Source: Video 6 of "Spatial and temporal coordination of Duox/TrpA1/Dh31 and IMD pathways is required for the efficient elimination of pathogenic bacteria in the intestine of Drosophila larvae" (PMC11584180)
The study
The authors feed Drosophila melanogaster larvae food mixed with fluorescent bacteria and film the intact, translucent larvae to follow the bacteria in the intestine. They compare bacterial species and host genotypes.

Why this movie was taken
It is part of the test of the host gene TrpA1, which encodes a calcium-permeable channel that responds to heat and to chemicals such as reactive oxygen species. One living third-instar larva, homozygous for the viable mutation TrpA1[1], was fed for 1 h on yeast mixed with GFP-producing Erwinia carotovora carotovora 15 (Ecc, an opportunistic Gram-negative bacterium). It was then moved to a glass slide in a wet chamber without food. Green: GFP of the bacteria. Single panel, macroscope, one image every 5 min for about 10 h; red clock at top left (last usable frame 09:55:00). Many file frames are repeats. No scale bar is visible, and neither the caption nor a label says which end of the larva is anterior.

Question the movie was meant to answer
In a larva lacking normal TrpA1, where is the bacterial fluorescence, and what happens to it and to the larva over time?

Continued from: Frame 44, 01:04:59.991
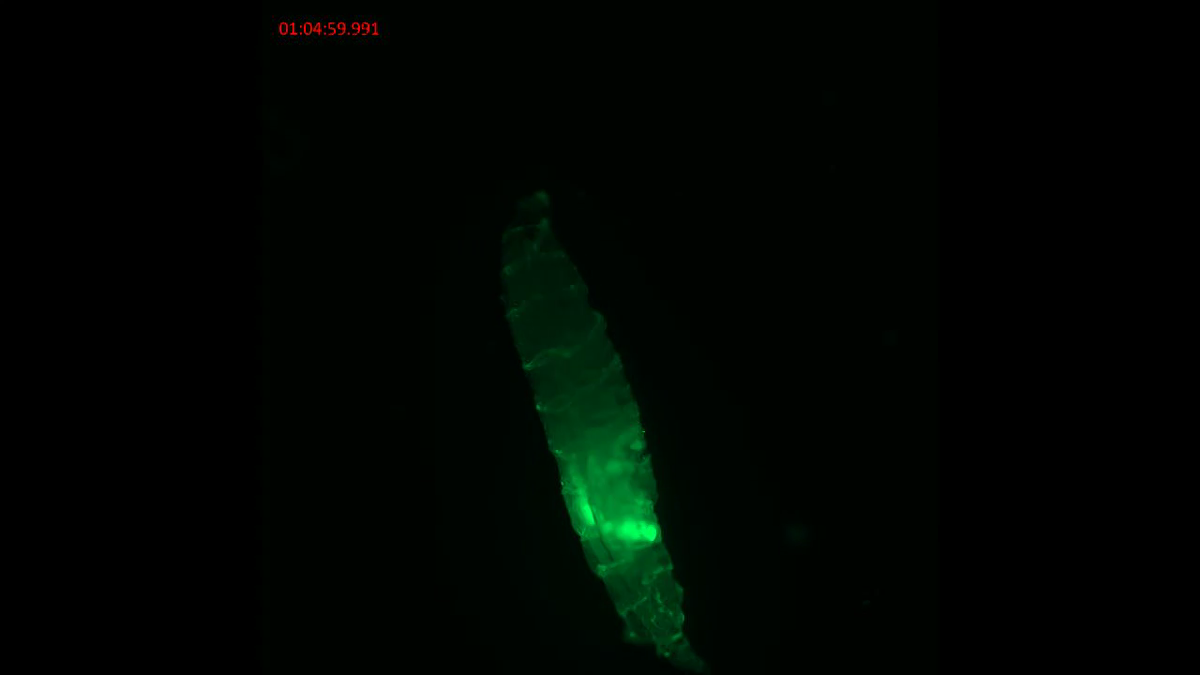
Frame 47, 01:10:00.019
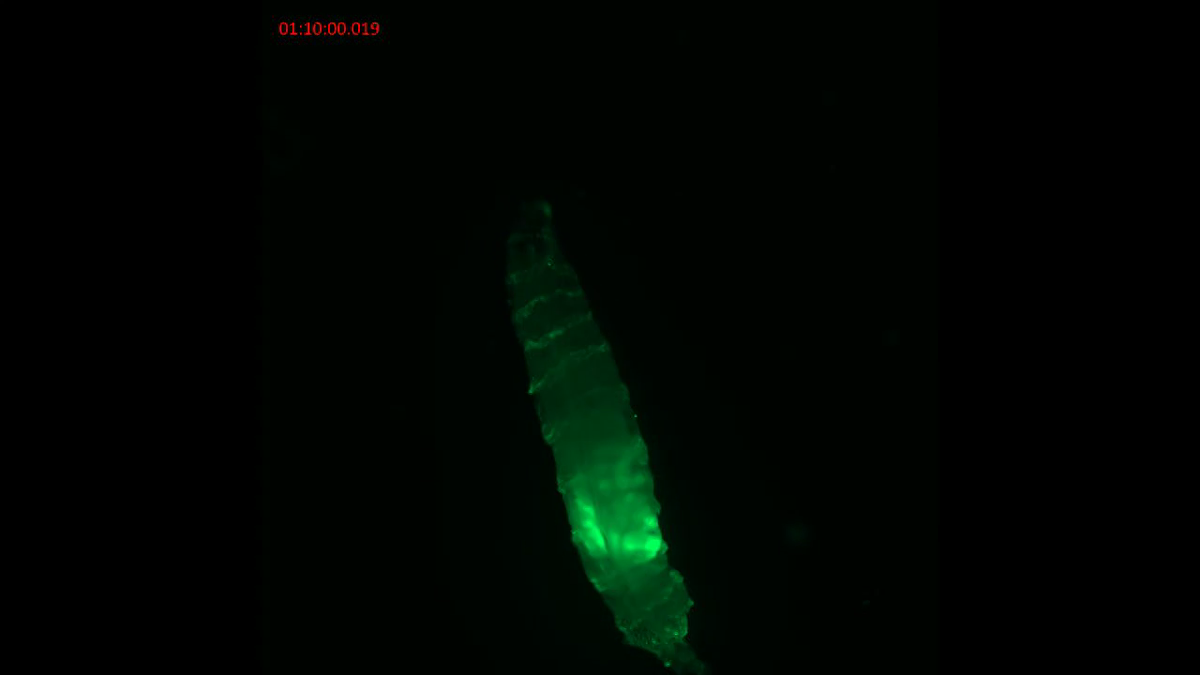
The larva has shortened its tapered half again, and the gut has slid back toward the tail-like end, returning the Ecc load to its earlier segments. Body-wall muscles have drawn the folds together in the tapered half and pulled the tip back slightly, while the crumpling just beyond the load has eased. The load has moved about 3% of a body length, opposite in direction to a spot on the flank cuticle, so the slide seen at 35 and 65 min has reversed both times. Across the tracheal trunk, the short streak has become a longer, broader pair of patches, as it lengthened with the shortening at 45 min. Pressure from the body wall probably pushed a filled loop toward the cuticle or squeezed bacteria along it.

The flank mass does not fit that simple pattern: instead of gathering, it has broken up, staying brightest at the flank, with a separate patch on its tapered-end side and a dimmer one near the trunk. Crowded folds therefore do not always come with gathering; visceral contraction or loop turning probably acts locally as well.

No expelled bacteria are visible, so at 70 min these movements still produce no lasting displacement of the load.

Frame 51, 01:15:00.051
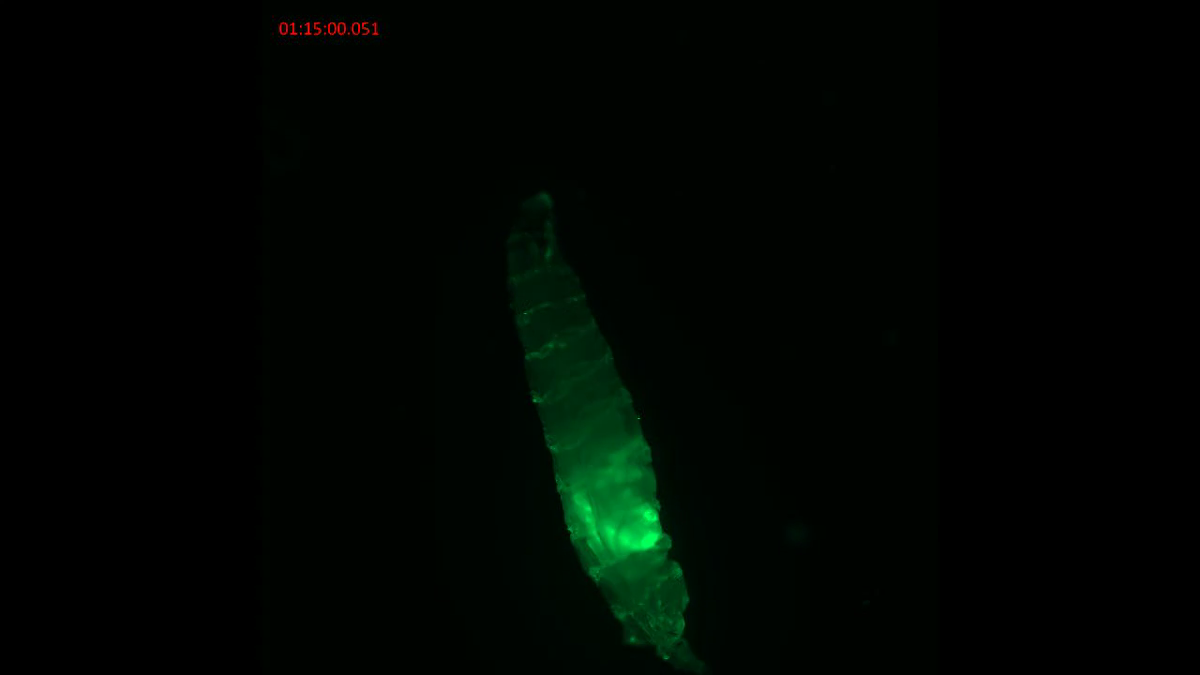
The larva has stretched its tapered half again, and the gut has redistributed its Ecc load within the same segments. Body-wall muscles have pushed the tip outward and spaced the folds there, while a sharp fold has formed just beyond the load, as at 35 min.

The streak across the tracheal trunk has dimmed and thinned, and haze toward the tapered end has strengthened a little, both fitting earlier stretches. The flank mass does not: its fragments have joined into a broader, bright curved band reaching toward the trunk, whereas it shrank at 35 and 65 min. Body posture therefore does not set whether this loop looks full; visceral contraction or loop turning probably does. The separate patch beside it now looks ring-like, perhaps a bend of gut seen nearly end-on.

The dim bulge at the flank is continuous with the new fold, so it is probably body wall. No bacteria have visibly left. A lengthwise structure shows again in the tapered end, weakly favouring mouthparts there.

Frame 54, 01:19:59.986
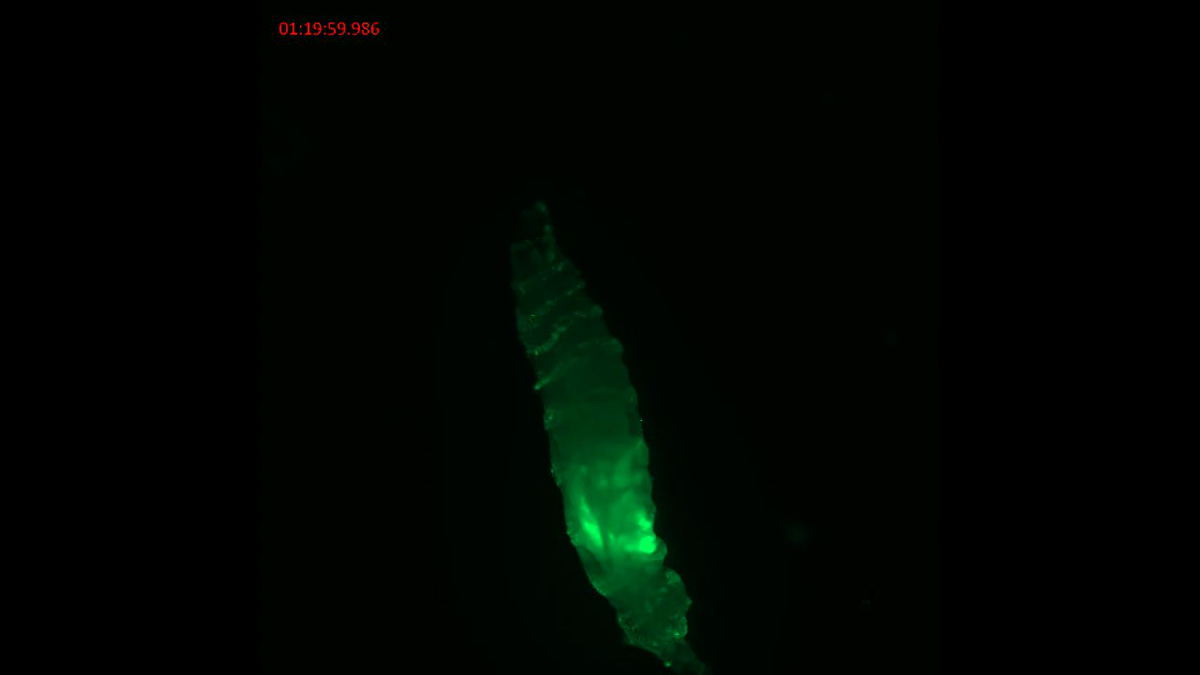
The larva has shortened its tapered half again, and the two sides of the Ecc load have responded in opposite ways. Body-wall muscles have crowded the folds there and drawn the tip back, while the sharp fold just beyond the load has eased. Across the tracheal trunk, the streak has become broader and brighter, as with the shortenings at 45 and 70 min; it dimmed or shrank with the stretches at 65 and 75 min. That loop therefore probably follows body-wall pressure, either rising toward the cuticle or receiving contents.

The flank loop again follows no such rule. Its curved band has dimmed toward the trunk, leaving a compact bright spot at the flank, and the ring-like patch is now irregular, so the ring was probably a passing view of a bend. Visceral contraction or turning could explain both. Haze toward the tapered end persists as soft patches.

No expelled bacteria are visible: at 80 min the load still moves within the same segments.

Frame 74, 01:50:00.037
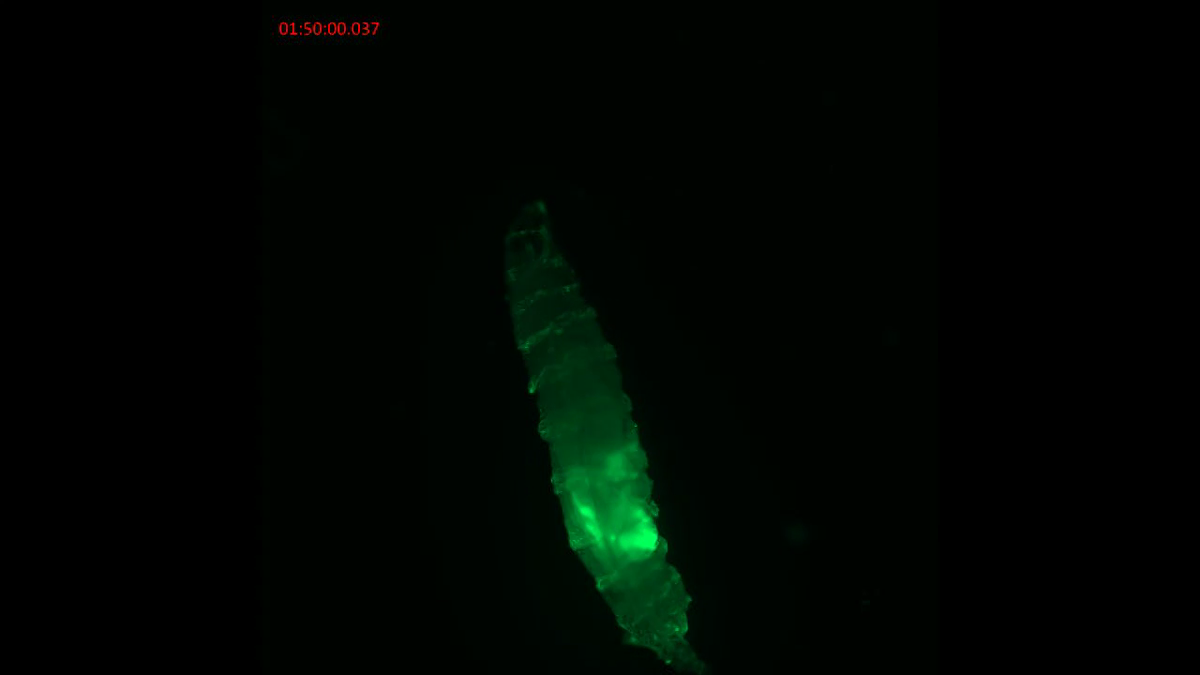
The gut has entered its longest steady spell so far: after one more rearrangement, the same Ecc-filled pieces can be followed for about 25 min while the body wall makes only small movements. Body-wall muscles lengthened the tapered half by 85 min, and the streak across the tracheal trunk narrowed, then split into two pieces, broadly as in earlier stretches.

The flank loop slowly filled out instead, from a compact spot to a broad bright mass. Toward the tapered end, haze along the same side condensed into a rounded patch that persists, probably a loop that has gathered bacteria or risen toward the cuticle. Over half an hour some growth is possible, but the streak's decline and saturation in the flank mass prevent a reading of total load.

The arched outline enclosing dark lengthwise structures in the tapered end now recurs in successive frames, strengthening the case for mouthparts and a posterior load. The bacteria remain in the same segments, with no visible expulsion or clearance.

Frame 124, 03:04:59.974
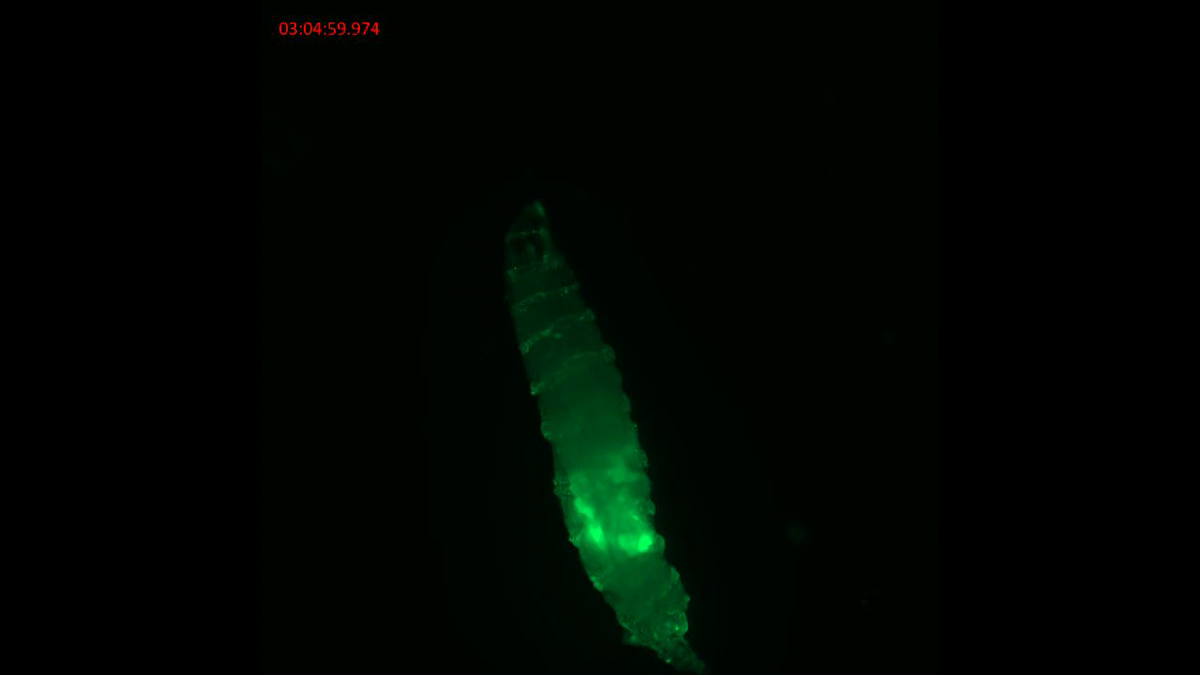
The gut has stayed in nearly one arrangement for another 75 min, so the early large rearrangements have given way to small, local ones. The flank mass, the streak across the tracheal trunk and the rounded patch toward the tapered end can all still be followed, and the body wall mostly holds one posture.

The clearest exception comes at about 2 h 25 min, when body-wall muscles crumple the region just beyond the load. The streak thins and dims, then recovers by 2 h 40 min as posture returns, supporting my earlier link between that loop and body-wall pressure. The larva was therefore still moving then; the smaller shifts since cannot show how vigorous it remains.

The flank mass has narrowed to a bright spot with a dimmer shoulder, and the rounded patch has blurred. Repacking or a change of depth probably explains this; some killing is possible, but the streak remains bright and the load's mean brightness is unchanged, arguing against general loss. Fluorescence outside the load has begun to rise slowly, by about 10% at both ends, perhaps autofluorescence, scattered light or leaked GFP. No bacteria are visibly expelled: after three hours, this mutant still retains a strong load in the same segments.

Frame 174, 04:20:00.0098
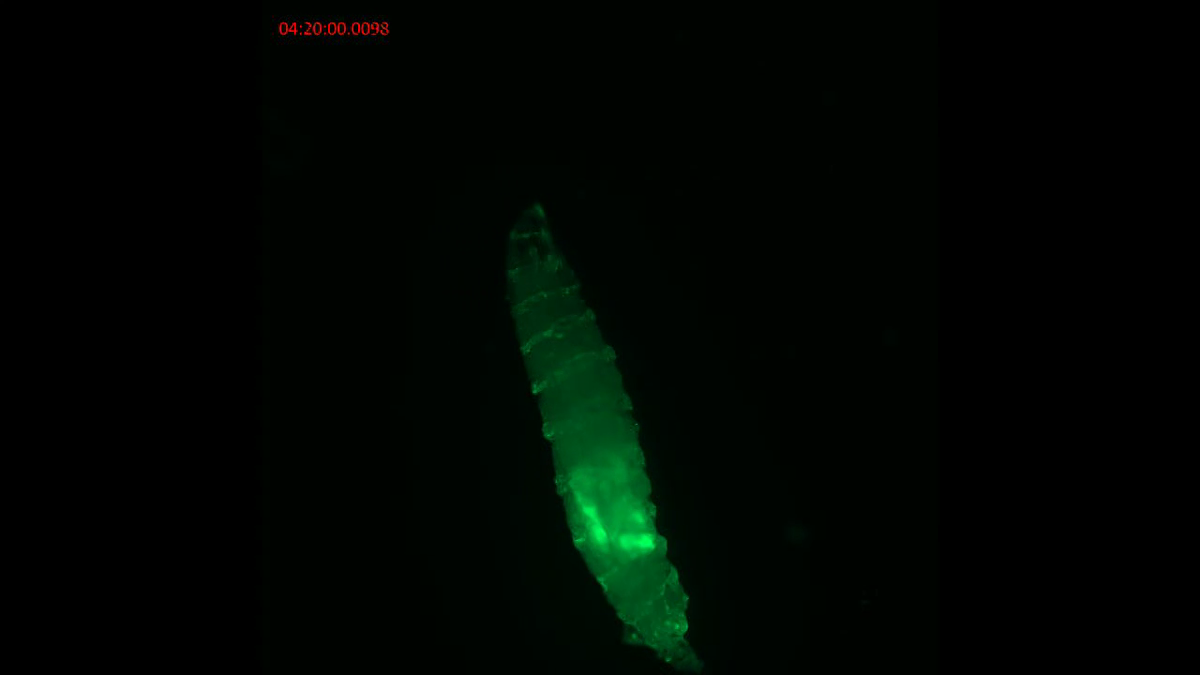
The gut has held its arrangement for another 75 min, so the Ecc load is now retained with almost no net movement. The streak across the tracheal trunk, the flank mass and the small spot beside it can all be followed throughout. The flank mass has evened out from a bright spot with a shoulder into a short band reaching toward the trunk, probably because bacteria repacked along one loop or the loop tilted. The rounded patch toward the tapered end has sunk further into haze, through a change of depth, emptying or some local killing. The bright pieces persist, so general killing or loss of GFP is not evident.

The rest of the body has brightened more clearly, by 10 to 20%, while the load has not. Scatter from the load alone should not grow faster than its source, so autofluorescence, altered tissue scattering or GFP leaving the gut are likelier.

The larva still moves a little. Around 3 h 40 min a small posture shift shrank the flank mass and narrowed the streak, and both recovered within 10 min. By 4 h 20 min the lengthwise structures in the tapered end have changed shape, as moving mouthparts would, and a fold has formed beyond the load. This argues that the larva is alive, though much less active than in the first hour, and no bacteria are visibly expelled.

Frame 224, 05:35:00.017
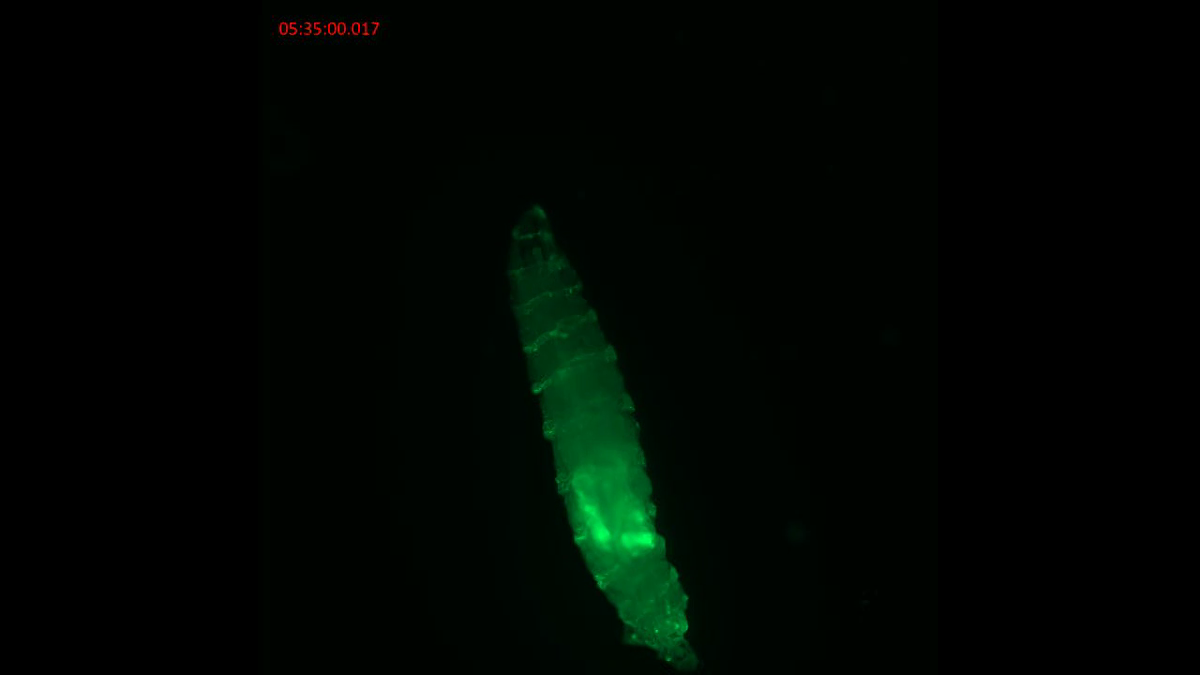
The gut still holds its Ecc load in the same segments, but small reversible changes show that the organ and larva have not gone still. The flank mass was a curved patch at 4 h 30 and again at 4 h 45 min, a narrow band at 4 h 35 and 4 h 55 min, patchier by 5 h 10 min and a bright band again at 5 h 15 min. Gentle visceral contraction or slight turning of one loop would explain this alternation. Ongoing killing would not, because the shape and brightness recover.

Body-wall muscles were active too. The region beyond the load crumpled at 5 h 15 and 5 h 25 min, and between them, at 5 h 20 min, the flank on the streak's side creased; each had eased within about 5 min. The flank band was compact and bright at 5 h 15 min but changed little with the flank crease. The streak remains, though its part toward the tapered end is somewhat dimmer, through a change of depth, repacking or a little local loss. The narrow terminal projection beyond the load has begun to draw in.

Fluorescence outside the load is up by a further 7 to 9%. After five and a half hours, this mutant shows motion without net transport, no visible expulsion and no general loss of GFP. Persistent GFP does not by itself prove that the bacteria are alive.

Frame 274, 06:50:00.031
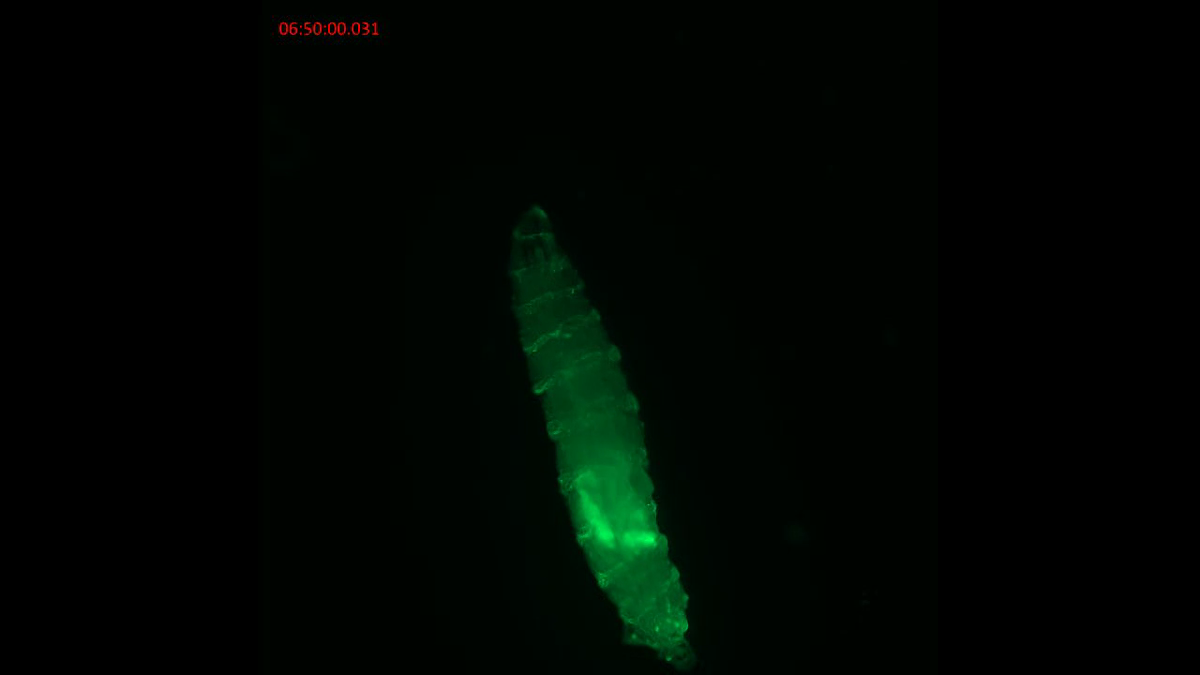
The gut has kept its Ecc load almost exactly in place for another 75 min, the quietest stretch of this length so far. The flank band, the small spot beside it and the streak across the tracheal trunk are all still present. By 6 h 50 min the band is somewhat dimmer and less even, the spot has softened towards it, and the brightest area of the load is about a quarter smaller. Slight tilting, repacking or blurring of the loop probably explains this; a little killing or GFP loss is possible, but the persistent streak argues against general loss. The rise in fluorescence elsewhere has nearly stopped.

Body-wall muscles still act briefly: the flank on the streak's side, nearer the tapered end, buckled at 5 h 45 min and recovered by 5 h 50 min, after which changes become very small. The presumed mouthparts have again changed shape slightly. The terminal projection has continued to draw in and has not re-extended, through contraction, drying or loss of internal pressure. The larva was therefore alive at least to 5 h 50 min and is now feebly active at most, since passive settling could cause shifts this small. No bacteria are visibly expelled, so retention continues with even less visible gut movement.

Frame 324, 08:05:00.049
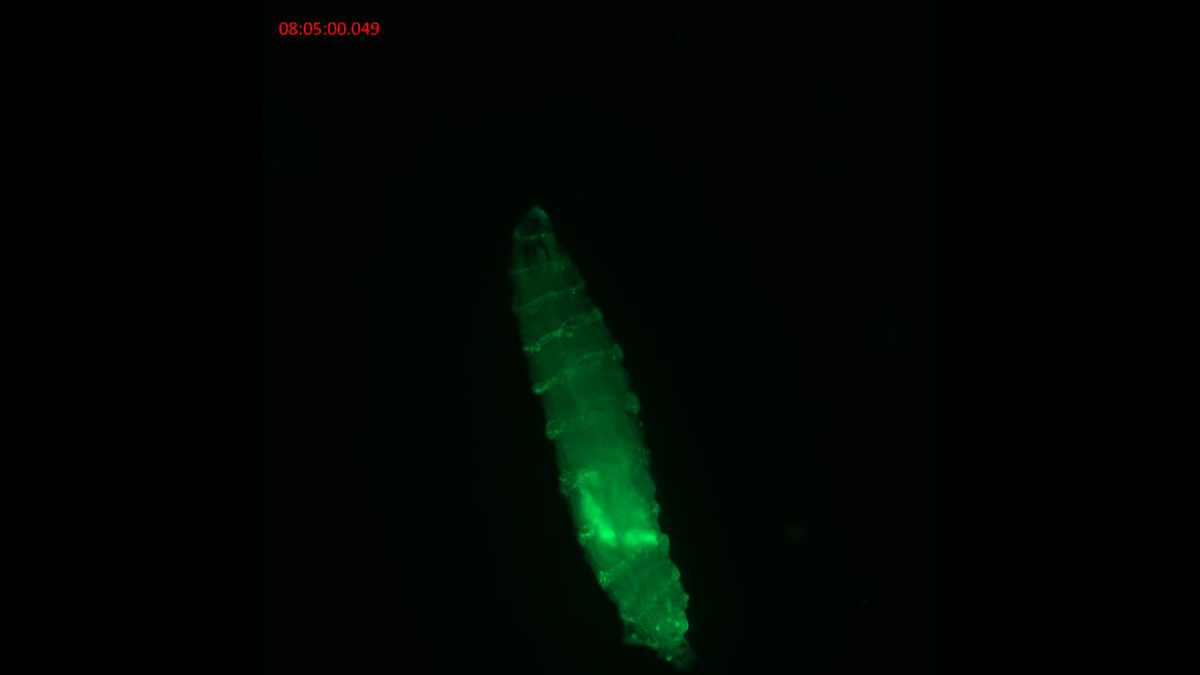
The gut rearranged its Ecc load only minutely over these 75 min, an even quieter stretch than the last. The streak across the tracheal trunk and the flank band keep their places and nearly their shapes. Twice, around 7 h 05 min and again at 7 h 55 min, the load's segments and the flanks beside them shifted sideways by about 1 to 2% of the body width and moved back within five minutes. Such reversal fits a weak contraction or slight roll better than passive settling, so the larva was probably still alive at 7 h 55 min.

Otherwise the body wall is almost still: the segment folds and both ends hold position, with no crumple-and-recover episode like those at 5 h 15 to 5 h 25 min and 5 h 45 min. By the end the larva could be alive and immobile, moribund or dead.

The bacteria still show persistent GFP and no visible expulsion. Fluorescence outside the load has risen a little again and is now about half as bright again as at 80 min, at both ends of the body. It is diffuse, with no new bright foci, so it need not mean escaped bacteria; autofluorescence, altered scattering or leaked GFP could produce it. If visceral and body-wall muscles have stopped, continued retention now says little about TrpA1-dependent transport.

